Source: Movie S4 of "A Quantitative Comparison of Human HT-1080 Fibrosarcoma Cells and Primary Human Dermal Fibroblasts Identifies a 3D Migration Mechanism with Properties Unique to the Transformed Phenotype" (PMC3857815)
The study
The authors compare HT-1080 cells, a human tumour-forming fibrosarcoma line, with primary human dermal fibroblasts (hDFs). They examine shape, adhesion and movement on defined 2D surfaces and inside 3D gels.

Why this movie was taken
It gives an overview of many cells of both types under the same 3D condition. Left panel: hDFs (label HDF). Right panel: HT-1080s. Both are untreated and embedded in "synthetic ECM", a poly(ethylene glycol) hydrogel with crosslinks that matrix metalloproteinases can cut and with the adhesion peptide CRGDS (220 Pa shear modulus, 1000 µM CRGDS). The images are greyscale and appear to be transmitted light; no fluorescent marker is mentioned. Each frame is a minimum intensity projection of a 200 µm z-stack from the middle of a gel about 1000 µm thick, so cells from different depths appear together. 15 min per frame, 24 frames, printed clock (Hr:Min) 00:00 to 05:45. Scale bars 100 µm.

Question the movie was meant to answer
How do the shapes and movements of the two cell types compare in the same 3D gel over about 6 h?

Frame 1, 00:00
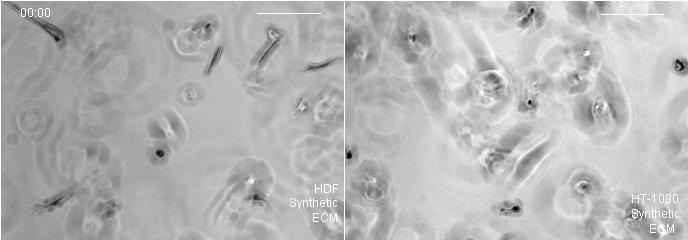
Two human cell types sit inside the same soft synthetic matrix. The mesh of a PEG gel like this is generally far smaller than a cell, so a cell can spread or advance only by cutting crosslinks with its matrix metalloproteinases or by deforming the network. Its integrins grip the CRGDS peptides, linking the gel to actin; actin polymerisation pushes protrusions out, and myosin II contracts the body and pulls the rear along. Since peptide, stiffness and degradability are matched, differences in shape or movement should mostly reflect how each cell type balances adhesion, proteolysis and contractility.

At the start, several dermal fibroblasts are already spindles, narrow and tapered and tens of micrometres long, so they have probably been cutting and gripping the gel since encapsulation. A few fibroblasts remain compact. The HT-1080s are mostly rounded or short, including the compact, rough-edged cell in the close-up, which suggests weaker polarised adhesion or stronger cortical tension, though recent division or poor health could also round a cell. A two-lobed HT-1080 near the bottom could be elongating, dividing or two neighbours. The broad rings are defocused cells at other depths, not spread cytoplasm. One frame cannot show which cells migrate.

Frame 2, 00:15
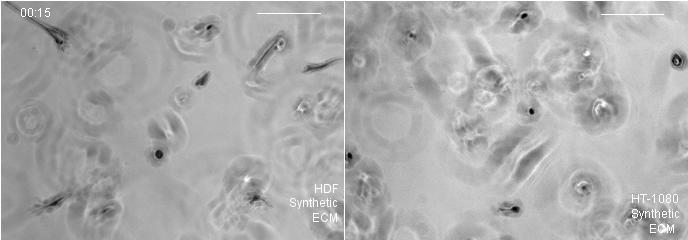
One fibroblast is already migrating: the short spindle in the upper middle moves along its own long axis by roughly 30–40 µm and becomes shorter and stouter. Its trailing end travels farther than its leading end, as expected when myosin II contraction pulls in a rear whose integrin attachments have released, although tilting into depth could add to the shortening. So large a shift in 15 minutes suggests a quick retraction, perhaps along space it had already opened, rather than steady cutting of fresh gel. Most other sharp fibroblasts keep their position and shape, so their spindles are anchored or slow for now.

Several HT-1080s already move without becoming spindles. The compact cell in the middle shifts about 15 µm, and the cell near the top and the one at the right edge each shift about 10 µm in different directions, while the ringed cell stays put, so this is not gel drift. A change in depth could explain part of any one step. The two-lobed cell near the bottom stays joined and in place, leaving division undecided. The blurred, elongated shapes beside the central cells are probably stretched HT-1080s at other depths, so rounding is not universal.

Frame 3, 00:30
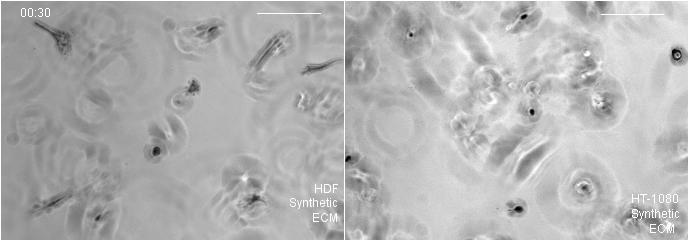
Two fibroblasts now show the rear-retraction half of the migration cycle. The upper-left cell loses roughly half of its long trailing process in 15 minutes, while its broad, splayed end advances only slightly and becomes more compact. Release of integrin attachments at the tail followed by myosin II-driven recoil would explain this, since a tail can slide back through a channel already opened while the front must still work through intact gel. The upper-middle fibroblast moves another 20 µm or so, but its smooth, stout outline turns ragged. It is probably pushing out several short protrusions after losing its spindle shape, though blebbing or tilting into depth could look similar.

The two-lobed HT-1080 draws together into one compact body, its extended side coming in, which favours a single contracting cell over division or two neighbours. The right-edge HT-1080 takes a second step of nearly 10 µm on the same heading while staying round, so a compact cell can keep a direction here. The central HT-1080 stays in place. The close-up cluster rearranges internally, but overlapping, defocused cells hide whether any of it travels.

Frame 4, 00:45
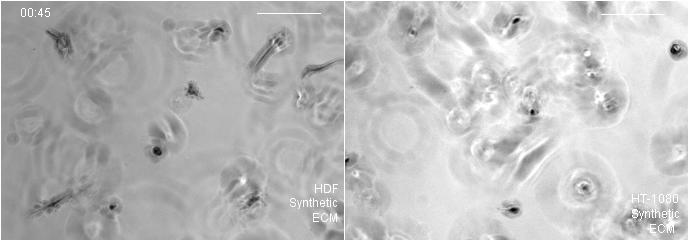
The fibroblasts retract or probe more than they advance. In the upper-left cell, the tail shortens by roughly another 20 µm while the broad end barely moves, so rear retraction continues ahead of front progress. The lower-left fibroblast shows a faint, beaded process reaching about 35 µm beyond its dense body toward the upper right. The dense body itself hardly lengthens, and faint patches already lay along this line, so the process may be a thin actin-driven extension, one tilting into view, or part of an overlapping cell. Its compact neighbour shifts about 25 µm and sharpens, so it may have moved in depth as well. The ragged upper-middle fibroblast now stays nearly in place, suggesting that its earlier fast slide has given way to probing without a stable front.

The HT-1080s stay compact but keep moving. The cell near the top steps about 14 µm down and left, the bottom cell about 8 µm left, and the right-edge cell adds about 6 µm, making nearly 25 µm on one heading in 45 minutes. Short protrusions followed by cortical contraction could cause these steps.

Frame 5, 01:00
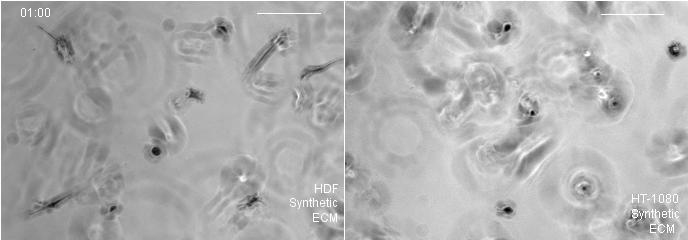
Two HT-1080s move farther without first becoming spindles. The cell near the top travels nearly 20 µm toward the lower left, its second large step on that heading, and the bottom cell that had drawn itself together moves about 9 µm sideways, again leftward. Neighbours such as the right-edge cell now barely move, so this is not gel drift. Short protrusions with quick rear contraction probably drive it. The fine mesh suggests local cutting or travel through opened space. At the central HT-1080, a second, defocused cell that had been approaching for half an hour now lies against or over it in projection. The central cell's own dense body does not change size or place, so the larger ringed outline comes from two overlapping cells and not from rounding.

The fibroblasts change mainly through their processes. The upper-left cell has a longer, thinner process as its body shifts slightly the other way. Stretching of a still-anchored tail could explain the thinning, but its tip also lies farther out, so regrowth or a process entering focus is possible. The lower-left cell's faint extension weakens instead of lengthening, while the process at its other end sharpens into a thin line. The ragged upper-middle cell again makes little headway.

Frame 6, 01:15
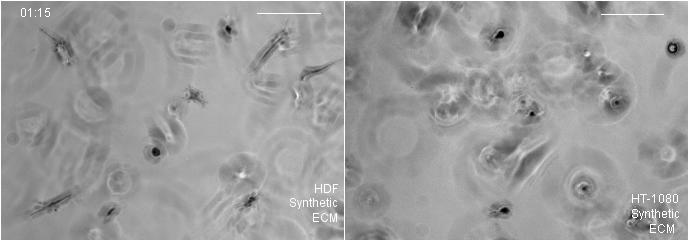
The lower-left fibroblast loses most of what remained of its faint extension toward the upper right. Its dense body keeps its place and length, so the spindle itself has not recoiled. A thin protrusion that failed to mature strong integrin attachments could have been drawn in, but it may also have tilted away or belonged to the defocused round cell that now lies beyond the tip. The upper-right spindle shortens from its lower end, and the ragged upper-middle fibroblast grows short radial spikes almost in place, supporting probing without a dominant front.

The HT-1080 near the top moves another 15 µm downward and leftward, its third large step in a row, so a compact cell can migrate persistently here. The bottom HT-1080 pushes a rough protrusion leftward while its body follows by only about 5 µm, so protrusion seems to lead. In the middle, a second dark core becomes visible about 25 µm from the central cell's own, inside the overlapping outlines, as expected for two cells at different depths. The cell at the top of the close-up takes on a rounder outline, through cortical contraction or a change in depth.

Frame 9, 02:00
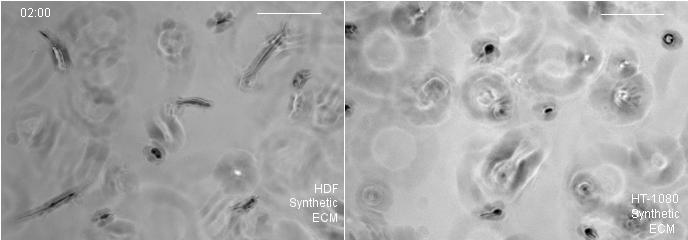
The ragged upper-middle fibroblast repolarises. Its radial spikes resolve first into a bent, few-pointed shape, then a smooth spindle about 50–60 µm long, so one actin-driven axis has probably won while contraction withdrew the rest. Polarity is reversible elsewhere too: the far-right fibroblast drops a process of roughly 40 µm within the first 15 minutes and stays compact, whereas the upper-right spindle extends its lower end and the lower-left cell lengthens a thin process at the end away from its lost extension.

The two overlapping HT-1080s in the middle pass each other and part, from about 25 to 70 µm between cores, fastest at 01:30–01:45. Both were visible before they met, the second coming in from above at another depth, so they are two cells crossing and not daughters of a division. The sharp one briefly stretches into a dumbbell as it starts to the right; the defocused one goes down and left. The HT-1080 near the top continues down and left, about 28 µm in all but slowing, and the bottom cell keeps edging leftward. Compact cells thus migrate persistently without long spindles.

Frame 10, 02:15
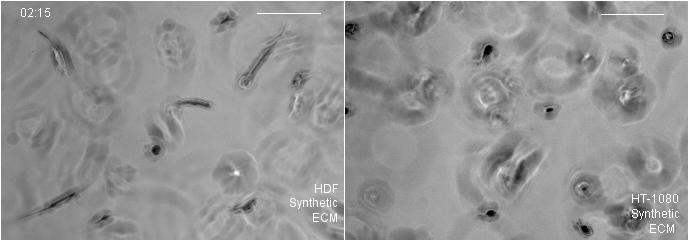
The bottom HT-1080 completes a step of compact-cell migration. Its body shifts roughly 10 µm in the direction its rough protrusion had pointed, and the elongated outline becomes shorter. That order, protrusion first and body afterwards, fits a front gripping CRGDS before myosin II contraction draws the cell up. A neighbour at the lower edge also moves several micrometres while compact. The HT-1080 near the top mostly pauses, becoming more elongated and comma-shaped, so its earlier run is intermittent. In the close-up, the small cell and the ringed cell hold position; changes in the broad rings around them probably reflect cells shifting in depth.

The fibroblasts keep their polarity with little net travel. The re-formed upper-middle spindle barely moves, so restoring an axis has not yet produced migration. The upper-right spindle becomes denser, with a more distinct blunt lower end, perhaps thickening or coming into focus. Just below the upper-middle spindle, a compact fibroblast rounds further without travelling, possibly through cortical contraction.

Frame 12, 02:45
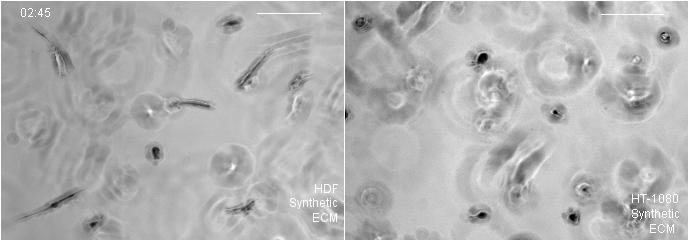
Several HT-1080s now migrate at once while staying compact. The lower-edge cell jumps about 25 µm up and left by 02:30, then nearly stops. The cell near the top draws in its comma tail and resumes its down-left course by roughly 15 µm, while the bottom cell adds a similar leftward step and ends elongated. A cell at the upper left edge moves steadily the opposite way. These different headings, with stationary neighbours, rule out simple gel drift and fit independent cycles of short protrusion, grip and contraction, probably helped by local gel cutting or opened space.

The upper-right fibroblast moves differently: its blunt lower end advances about 10–15 µm, mostly first, then the opposite thin process fades from its far end. Front extension followed by tail release would explain this, though the process may have tilted out of focus. A defocused, elongated fibroblast beside the upper-middle spindle becomes a symmetric halo after 02:30, suggesting rounding or reorientation. The compact cell below regains slight elongation, so its rounding was temporary.

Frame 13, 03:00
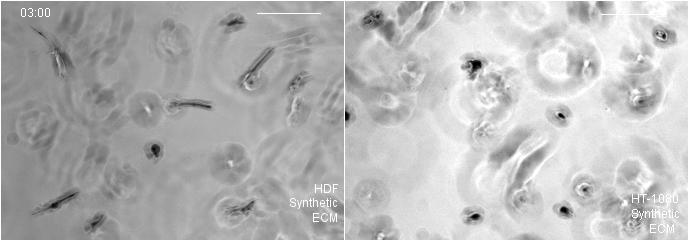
The HT-1080 near the top shows compact-cell migration most clearly here. At 02:45 a fan of faint lobes spread from its down-left side, and now the dense body has moved roughly 15 µm that way, carrying new blunt knobs at its front. These may be blebs, pushed out by cortical contraction, or short actin-driven protrusions; 15-minute sampling cannot separate them. The lower-edge cell resumes its up-left course after its near-stop, by about 15 µm. The bottom cell draws its elongated outline in as it edges left, and the upper-left cell keeps going the opposite way, so several headings now persist. The cluster's changed texture is hard to interpret because the whole HT-1080 panel brightens.

The fibroblasts mainly retract. The lower-left spindle loses about 25 µm of its regrown process while its other end stays nearly fixed, another extension that failed to hold. The upper-right cell's thin process keeps fading, but its blunt front makes no clear advance, suggesting tail release or tilting out of focus.

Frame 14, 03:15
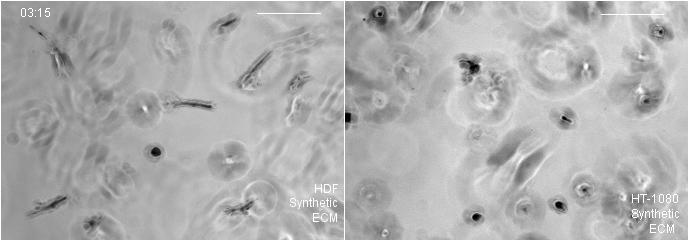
A compact fibroblast below the upper-middle spindle rounds up fully, going from a ragged outline to a smooth, dense sphere almost in place. Cortical myosin II tension with loss of integrin grip would do this. Mitotic entry is possible, but no chromosomes are resolved and the body does not enlarge. The lower-left spindle gives up roughly another 15–20 µm from its upper-right end while its other end creeps outward only slightly, so retraction still outweighs advance. The fibroblast near the top does travel, about 10 µm along its length, and becomes more tapered.

The HT-1080s keep taking compact-cell steps. The upper-left and lower-edge cells each continue their earlier headings by about 10 µm, and the top cell's lobed front extends leftward. The bottom cell instead rounds and stops, so its leftward run of about 65 µm has at least paused. The HT-1080 that had parted from its neighbour in the middle, now the isolated cell at the lower left of the close-up, moves about 8 µm farther away, some 35 µm since 02:00. Its dense core becomes a narrow dumbbell again, as when it set off, perhaps squeezing through a tight opening; early division or tilting could look similar.

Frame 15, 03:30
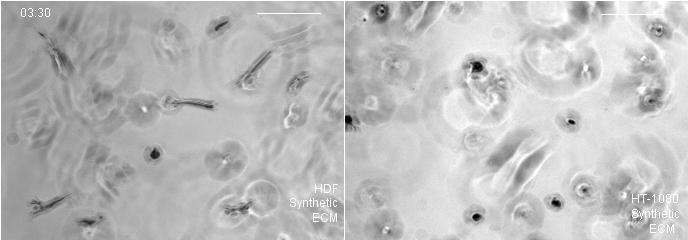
The HT-1080 near the top withdraws its lobed front, and the dense body tightens into a compact shape almost in place. Lobes that reached about 20–25 µm from the body shrink to small remnants, so this protrusion was not followed by a step. It probably lacked firm integrin anchorage and cortical contraction pulled it in, though some lobes may have left the focal depth. The isolated dumbbell-shaped HT-1080 closes into one oval while shifting about 10 µm, which favours squeezing or reorientation over the division I left open. The lower-edge cell adds a smaller step up and left, while the bottom cell stays paused.

Among the fibroblasts, the smooth sphere regains a small point at its upper edge, so its rounding may be reversible, with no sign of division. The fibroblast near the top shortens and moves about another 10 µm down and left. The lower-left spindle splays its left end into several short branches, probably competing protrusions, with little net travel. The upper-left cell's thin tail shortens by roughly 10 µm.

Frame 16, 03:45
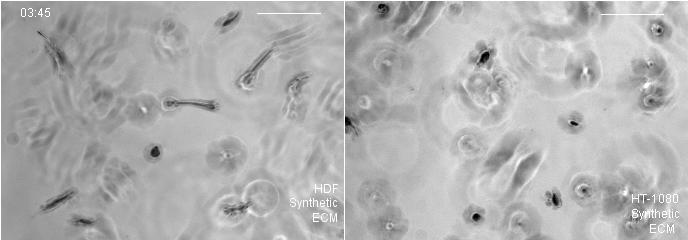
The HT-1080 near the top repolarises after losing its down-left lobes. Its dense body lengthens and moves nearly 20 µm up and right, while the defocused cluster below it stays put. Smooth, rounded lobes now surround several sides, including the new leading side. Their shape fits blebs, pressed out by cortical contraction, but similar soft lobes ringed the compact fibroblast near the top around 01:30, so superimposed planes of the same cell may contribute. A reversal this quick may partly reuse space the cell had already opened; it heads back along the line by which it came. The HT-1080 that came in from the lower edge, now beside the ringed cell, changes from an oval into a many-lobed body with a shift of only about 6 µm, so lobes can appear before any large step.

The lower-left fibroblast draws in its splayed branches and advances its opposite end by roughly 10 µm, resolving competing protrusions into one spindle. The fibroblast near the top also reverses, moving about 15 µm up and right. The smooth, compact fibroblast stays rounded without visible division.

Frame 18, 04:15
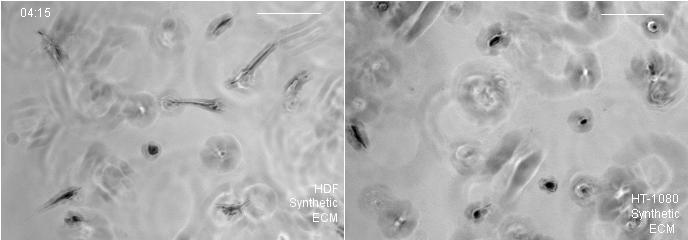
The HT-1080 near the top turns its reversal into sustained migration. Its dense body travels roughly 30 µm up and right in two similar steps while its lobes become less distinct and it stays short. The HT-1080 from the lower edge, beside the ringed cell, follows its lobed phase with a step: by 04:00 the body has moved more than 20 µm upward and smoothed, then almost stops. Contraction-driven blebs may explore before one direction gains traction, though causation is unproven. The bottom cell, paused for 45 minutes after its leftward run, pushes out a cluster of lobes up and right that becomes one tapered protrusion, with little body movement, so its polarity has turned. A left-edge HT-1080 enters as a distinct spindle, confirming that this line can elongate here.

The lower-left fibroblast shifts its thick body roughly 15 µm up and right, leaving a thin, probably still-attached tail. Its small neighbour creeps a further 15 µm or so the other way and is now about 60 µm left of where it lay at 00:45, so a compact fibroblast can also travel persistently. The fibroblast near the top reverses again, mostly after 04:00, probably reusing opened space. The upper-middle spindle fans and extends slightly, while the smooth sphere remains rounded.

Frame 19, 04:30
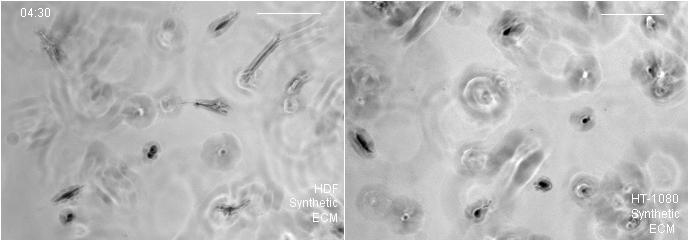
The long-rounded fibroblast becomes two-lobed, with two dense bodies touching almost in place. Coming over an hour after it became a smooth sphere, this could be cytokinesis after mitotic rounding. But the same cell took a bean-like, two-lobed shape at 02:00 and lengthened at 02:45, each time closing up again, so a reversible pinch or tilt of one cell is at least as likely.

Other fibroblasts shorten from one end. The lower-left cell pulls in the thin tail it left behind, by nearly 20 µm, while its front gains only a few micrometres, supporting delayed integrin release and myosin II recoil. The upper-middle spindle gathers into a ragged body at its right end, its rear drawing in by more than 40 µm and leaving a fine thread. The upper-right cell's lower tip disappears by roughly 20–30 µm while its opposite end reaches farther, so that front was withdrawn or tilted out of focus.

The HT-1080 near the top moves about another 25 µm up and right, its core shortening as broad lobes flank it. The left-edge spindle shifts roughly 15 µm and thickens, so elongated HT-1080s travel here too. The close-up cluster's new rings probably reflect depth changes.

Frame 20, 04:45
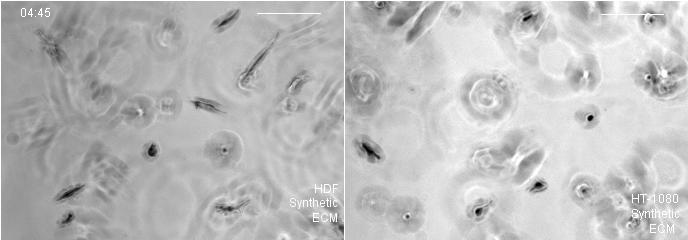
The two-lobed fibroblast looks like a single cell again: its dense lobes have merged into one teardrop with a short point. Separated daughters would not normally refuse, so the pinch was more likely contraction or tilting, although one daughter lying over the other remains possible.

The upper-middle fibroblast loses its fine thread, and its ragged body becomes a tidier spindle roughly 10 µm closer to where the thread lay. The thread was therefore probably still gripping CRGDS, so myosin II contraction could draw the body back along it before it was absorbed or released. The lower-left and top fibroblasts advance only about 5–10 µm up and right.

The HT-1080 near the top covers nearly 40 µm more up and right, its largest step, so its reversal has now persisted for over an hour, and it is back within about 10 µm of where it began at 00:00. Its return runs close to its outward line, which fits reuse of space it had opened. The left-edge spindle moves about 15–20 µm down and right while staying elongated. The ringed cell stays put, showing that these runs belong to individual cells.

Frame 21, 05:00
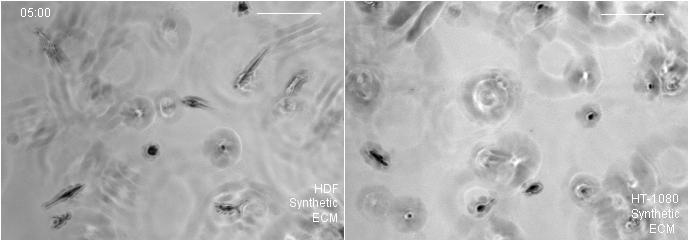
Fibroblasts can also make fast, polarised runs in this gel. The cell near the top slides roughly 30 µm up and right to the edge of the field and shortens into a compact body, consistent with a released rear recoiling along the track it has travelled back and forth, though tilting may add to the shortening. The upper-middle spindle advances about 20 µm in the direction its lost thread had pointed, supporting a gripped thread that helped guide the body. The lower-left cell lengthens its rear again by about 15–20 µm. The upper-right spindle's far process fades while its lower tip returns close to where it was at 04:15, so that end was only briefly lost. The teardrop-shaped fibroblast returns to one sphere, further weakening the division reading.

The HT-1080 near the top runs nearly 30 µm more on the same heading, now past its starting place, and the left-edge spindle continues down and right by nearly 20 µm. In the right-edge cluster, a compact cell moves about 14 µm down and stands clearer of its neighbour, so these are probably separate cells; the isolated one beside it stays put. A defocused elongated cell becomes a round halo, through rounding or reorientation.

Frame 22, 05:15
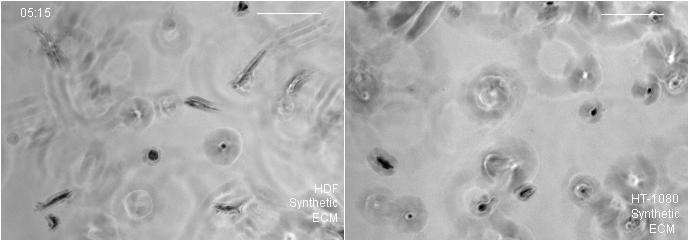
The lower-left fibroblast reverses: its upper-right end draws back roughly 15 µm while the opposite process extends by nearly as much. The tail it regrew last interval has probably gained enough integrin grip to act as a front. Its small neighbour becomes compact and moves about 12 µm farther left, continuing a leftward course it has kept for hours while the spindle went the other way, so the shared direction now is better explained by its own migration than by gel deformation. The upper-middle spindle stretches about 15 µm toward its right end while its left end follows only slightly, consistent with front extension ahead of rear release. The long-rounded fibroblast remains a single sphere, so division still looks unlikely.

The left-edge HT-1080 keeps its down-right course by about 13 µm but thickens, as if contraction were bringing its rear up. The dark, tapered HT-1080 that entered from the lower edge moves roughly 14 µm down and left and shortens; having climbed past the ringed cell, it has curved to a new heading, nearly 120 µm from where it appeared at 02:00. The isolated cell, static last interval, shifts about 9 µm up and right as its core elongates that way, while the ringed cell stays put. HT-1080 movement thus remains intermittent and independently directed.

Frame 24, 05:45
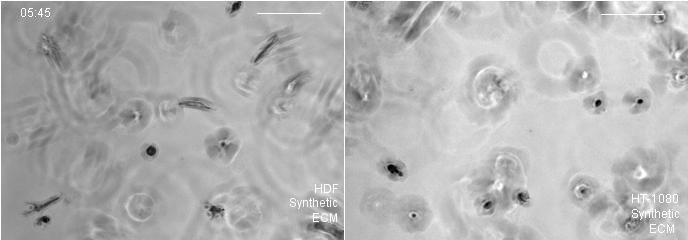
The upper-right fibroblast completes a mesenchymal step. Its upper-right end stretches slightly first; after 05:30 the lower end pulls up by nearly 50 µm while the upper end gains about 25 µm, so the whole body shifts and shortens. Sudden integrin release and myosin II recoil would explain this. A faint, blurred outline stays where the lower end was, so a remnant, the emptied channel or another cell may lie there. The lower-left spindle keeps its reversed polarity, moving about 15 µm left behind a forked tip, which supports its regrown tail acting as a front. The upper-middle spindle extends right, then withdraws and lengthens left, so that front did not hold. A lower-right fibroblast draws into a ragged, compact body.

The isolated HT-1080 and the compact one to its right converge steadily, each moving about 15–20 µm; chance or attraction could explain this. The left-edge cell slows and becomes lobed, while the tapered cell from the lower edge rounds and stops. The bottom cell has now crept about 20 µm back along its up-right protrusion.

Over these hours, fibroblasts mostly lengthen, retract and reverse along an axis, although the small lower-left one travels about 110 µm. HT-1080s more often travel as compact bodies, several for about 90–120 µm before stopping or turning. Both vary, and the rounded fibroblast never visibly divides.

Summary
In this fine-mesh gel, cells probably advance by cutting crosslinks, gripping CRGDS through integrins and contracting with myosin II. The study's companion movies support the first two for HT-1080s: they hardly move with a metalloproteinase inhibitor and stay nearly in place without CRGDS. Most sharply imaged fibroblasts built spindles, then lost or reversed them. The lower-left cell shifted up and right around 04:15 and reversed by 05:15. A radially spiked neighbour regained one axis by 02:00. The upper-right spindle's lower end recoiled by nearly 50 µm after 05:30. These steps produced little lasting travel in several cells, and one compact fibroblast stayed almost in place throughout, but a small fibroblast beside the lower-left spindle crept about 110 µm in one direction.

The HT-1080s mostly moved as short, often lobed bodies, alternating runs and pauses. The cell near the top travelled roughly 120 µm down and left by 03:15, lost its lobed front at 03:30, then ran back past its starting place. The bottom cell ran about 65 µm left, paused, put out a protrusion the other way at 04:00 and followed it slowly. Two cells overlapped in the middle at 01:00–01:30 and parted without dividing. A spindle-shaped HT-1080 travelled from 04:00 and was compact and lobed by 05:45. The different headings and the stationary ringed cell exclude simple gel drift.

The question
The movie answers the question partly. Many fibroblasts stay elongated with pointed or splayed processes (00:00, 01:15, 03:00, 05:45), moving mainly back and forth along an axis; the lower-left and upper-right cells end close to where they began. HT-1080s are typically shorter and rounder, with dark bodies mostly 1.3–2.2 times longer than wide against about 2–5 in most fibroblasts. Several cover long distances: about 120 µm for the top cell before it turned, 120 µm for the lower-edge cell (02:00–05:45), 105 µm for the central one and 90 µm for the left-edge one (04:00–05:45). Exceptions exist on both sides: round fibroblasts, a fast fibroblast slide at 00:15, one fibroblast travelling as far as the HT-1080s, an elongated HT-1080 and stationary ones. The shape contrast is clearer than the speed contrast, because projection hides depth movement, many cells are defocused, and only the dozen or so sharpest cells could be followed.

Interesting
First, the top HT-1080 turned around and retraced its outward path to within about 6 µm sideways, faster on the last part of the return (25–37 µm per 15 min) than on the way out (at most 19). It may have reused a channel it had cut. I am sure of the retracing in projection, but not of the channel. Fluorescent gel or a cleavage-sensitive crosslinker, imaged in 3D, would show tracks; blocking metalloproteinases after a track forms would test reuse.

Second, HT-1080 lobes sometimes preceded a step (03:00, 04:00) and sometimes withdrew without one (03:30). They could be blebs that need adhesion to give traction, but a compact fibroblast showed similar lobes around 01:30, so superimposed focal planes may contribute. Confidence is moderate for the lobes, low for the mechanism. Membrane and actin reporters at seconds per frame, with myosin II or Arp2/3 inhibition and varied CRGDS, would test it.

Third, a rounded fibroblast became two-lobed at 02:00 and again at 04:30 but closed each time, and was one sphere by 05:00. In the study's movie of a fibroblast dividing in this gel, the rounded cell splits and both daughters spread, which this cell never does. Reversible contraction or tilting is likelier than failed cytokinesis. Confidence in the shape change is moderate, in any cause low. Chromatin and membrane labels with a viability dye would distinguish these.

